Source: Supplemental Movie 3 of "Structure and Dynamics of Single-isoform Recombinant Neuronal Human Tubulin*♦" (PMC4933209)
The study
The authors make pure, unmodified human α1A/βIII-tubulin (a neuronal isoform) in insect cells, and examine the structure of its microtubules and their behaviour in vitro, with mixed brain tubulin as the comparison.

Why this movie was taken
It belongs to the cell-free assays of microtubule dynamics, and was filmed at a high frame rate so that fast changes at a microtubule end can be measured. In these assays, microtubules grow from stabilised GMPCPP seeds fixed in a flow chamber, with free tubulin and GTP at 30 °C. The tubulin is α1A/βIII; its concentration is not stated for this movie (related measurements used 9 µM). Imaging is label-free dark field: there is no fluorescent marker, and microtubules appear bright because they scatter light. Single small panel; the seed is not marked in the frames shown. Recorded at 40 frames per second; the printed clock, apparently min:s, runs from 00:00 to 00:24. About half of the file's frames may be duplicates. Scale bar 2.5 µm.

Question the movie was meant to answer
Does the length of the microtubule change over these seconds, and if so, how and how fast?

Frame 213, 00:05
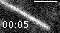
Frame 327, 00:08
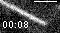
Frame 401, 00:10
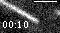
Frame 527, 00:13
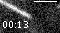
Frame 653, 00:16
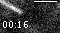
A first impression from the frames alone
Depolymerisation nearly stalls within a single shrinkage, then resumes without regrowth. Seen: the end retreats at about 25 µm/min, almost stops from about 10.9 to 11.6 s, creeps until about 12.4 s (about 9 µm/min across the whole slow stretch), then speeds up again. Fast shrinkage would have removed about 0.3 µm during the stall, well above the averaged tip error of 0.02-0.03 µm. Inference: the end may meet a local patch that resists peeling, such as retained GTP-tubulin, a lattice defect or a brief surface contact. A chance drop in the number of peeling protofilaments is also possible. No associated protein is present, so the cause should lie in the lattice or the surface.

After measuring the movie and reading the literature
Collapsing microtubule hesitates for one second
In the one filmed collapse of one microtubule made from a single pure tubulin type, the end almost stopped for about one second and then went on shrinking without visible regrowth; the hesitation is seen in the images, but its cause was not tested and chance is not excluded.

Two things must be said first. This is one hesitation in one shrinkage of one microtubule, and the tests that would reveal its cause (repeated shrinkages on one seed, a brain-tubulin control at 40 frames/s, a probe for GTP-like lattice) cannot be run on the published movies, because the other two were filmed at 5 s per frame.

A microtubule that has lost its cap is expected to shrink fairly steadily. Here the end shortens at about 25 um/min, nearly stops, then continues at about 24 um/min. For frames 428-460 a two-dimensional fit, a straightened-profile fit and integrated brightness give -4.2, -4.7 and +0.3 um/min, each with an error of 2-3. A three-piece fit places the slow stretch at frames 433-475, about 10.8 to 11.9 s, at 5 um/min. Decoded frames do not repeat and the clock is regular; alternate frames were not available. The reader's longer interval averages 7-10 um/min; its later part is noisy, and a floating speck touches the tip at frame 491.

Direction, width and brightness of the arm did not change, which speaks against tilt and defocus. Sideways movement gives no sign of sticking, but brief contact with the glass is not excluded.

Is it more than chance? Measurement error on a steadily moving tip gives such a deficit in at most 0.2% of simulations. Random loss of single 8 nm layers gives p 0.007 or less over 0.8 s or more, but 0.22 over 0.5 s. With the unevenness fitted to the whole trace (27 nm steps) p is 0.09-0.79; fitted without the stall (12 nm) it is 0.002-0.42, depending on the window. Two milder slow stretches favour generally uneven shrinkage. So chance is not excluded.

One lead: before the end arrived, the shaft beyond about 4.2 um was about 10% dimmer than just behind it, in four time blocks. A change in protofilament number could do this. Against it, a change as large or larger near 2.5 um has no comparable stop, dwell does not correlate significantly (p 0.14), and the place was chosen after seeing the stall.

The source paper's relevant passages, Fig. 4 and the supplement use one slope per event and mention no slowing; the example kymograph shows no evident step of this size. The nearest work describes longer interruptions in microtubules with added GMPCPP-tubulin (PMC7423891). What is left as new is one brief stop without the analogue. It is seen; its cause is unknown.

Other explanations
1. Tip-tracking noise, repeated or spliced frames: against - kept frames are distinct, the clock is regular, and three measures agree for frames 428-460. Not tested: undecoded frames. 3%.
2. Tilt or defocus: against - slope, width and brightness unchanged. Cancelling about 0.3 um needs about 7% of the visible length, while the length before shrinkage is steady. 2%.
3. Surface contact: not excluded. Arm wandering at 2.7 um is 0.24 px in the stall, 0.23 before, 0.15-0.19 after; tip wandering declines smoothly with length (0.48, 0.30, 0.23, 0.19 px), with no sign of pinning. 10%, including neighbouring objects.
4. Passing particle: at frame 491 a speck touches the tip, after the near-stop; none is seen at the tip in the sampled frames 431-463. Explains at most the late part.
5. Stochastic peeling: 50%, see best explanation.
6. Change of protofilament number, counted within (i): before the tip arrives, the shaft beyond about 4.2 um is about 10% dimmer than at 3.8-3.9 um (about 135 against 150 above background), in 4 of 4 time blocks. Against - an opposite change near 2.4-2.5 um is as large or larger (-18 to -20 against 13 to 16) and has no comparable stop; pixels are partly saturated (4.8%); speed is similar on both sides; correlation of dwell with the step is 0.26 over 33 positions (circular-shift p 0.14); the place was noticed after the fact. A lead only.

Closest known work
Nearest, PMC7423891 (opened): in vitro, microtubules with 40% or more GMPCPP-tubulin stop temporarily ('interruptions', average 7.8 s at 40%); in simulation, near-zero loss where straight dimers cluster. Same: temporary stop within one shrinkage. Differs: analogue added on purpose, far longer stops; its analogue-free control was 'relatively constant' at 100-300 nm/s with minor fluctuations. Left as new: one brief stop without analogue, drug or associated protein.
PMC3260198 (opened): shortening slows from 0.49 to 0.16 um/s in GMPCPP-containing islands. Differs: engineered islands.
PMC4333834 (opened): model in which energy minima temporarily hold GDP protofilaments partly peeled. Differs: theory, no 1 s stop seen in the passages read.
PMC8713758 (opened): drug-induced defects give stable rescue sites; no clear correlation of shrinkage rate with protofilament number. Differs: drugs, regrowth.
PMC12146719 and PMC7280784, passages only: no matching stall found.
From memory, not found by the 10 searches and not tested: work on 'stutters' in length histories and on slowing during shrinkage. If these hold, little is new.

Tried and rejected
Tip taper: the free fit suggested a sharper end in the stall (1.42-1.47 against about 1.9 px), but tip-aligned averages gave 1.86 +/- 0.06 against 2.07 +/- 0.09, the later slow stretch was 2.01 +/- 0.10, and a fast stretch was 1.72 +/- 0.07. No claim of a blunt end.
Brightness against dwell: correlation 0.03 (p 0.36) for brightness and 0.26 (p 0.14) for its step. The first brightness profile was confounded by the clock mask and was redone on the unmasked side.
Integrated intensity fails late in the movie and was not used there. Other movies are too slow.

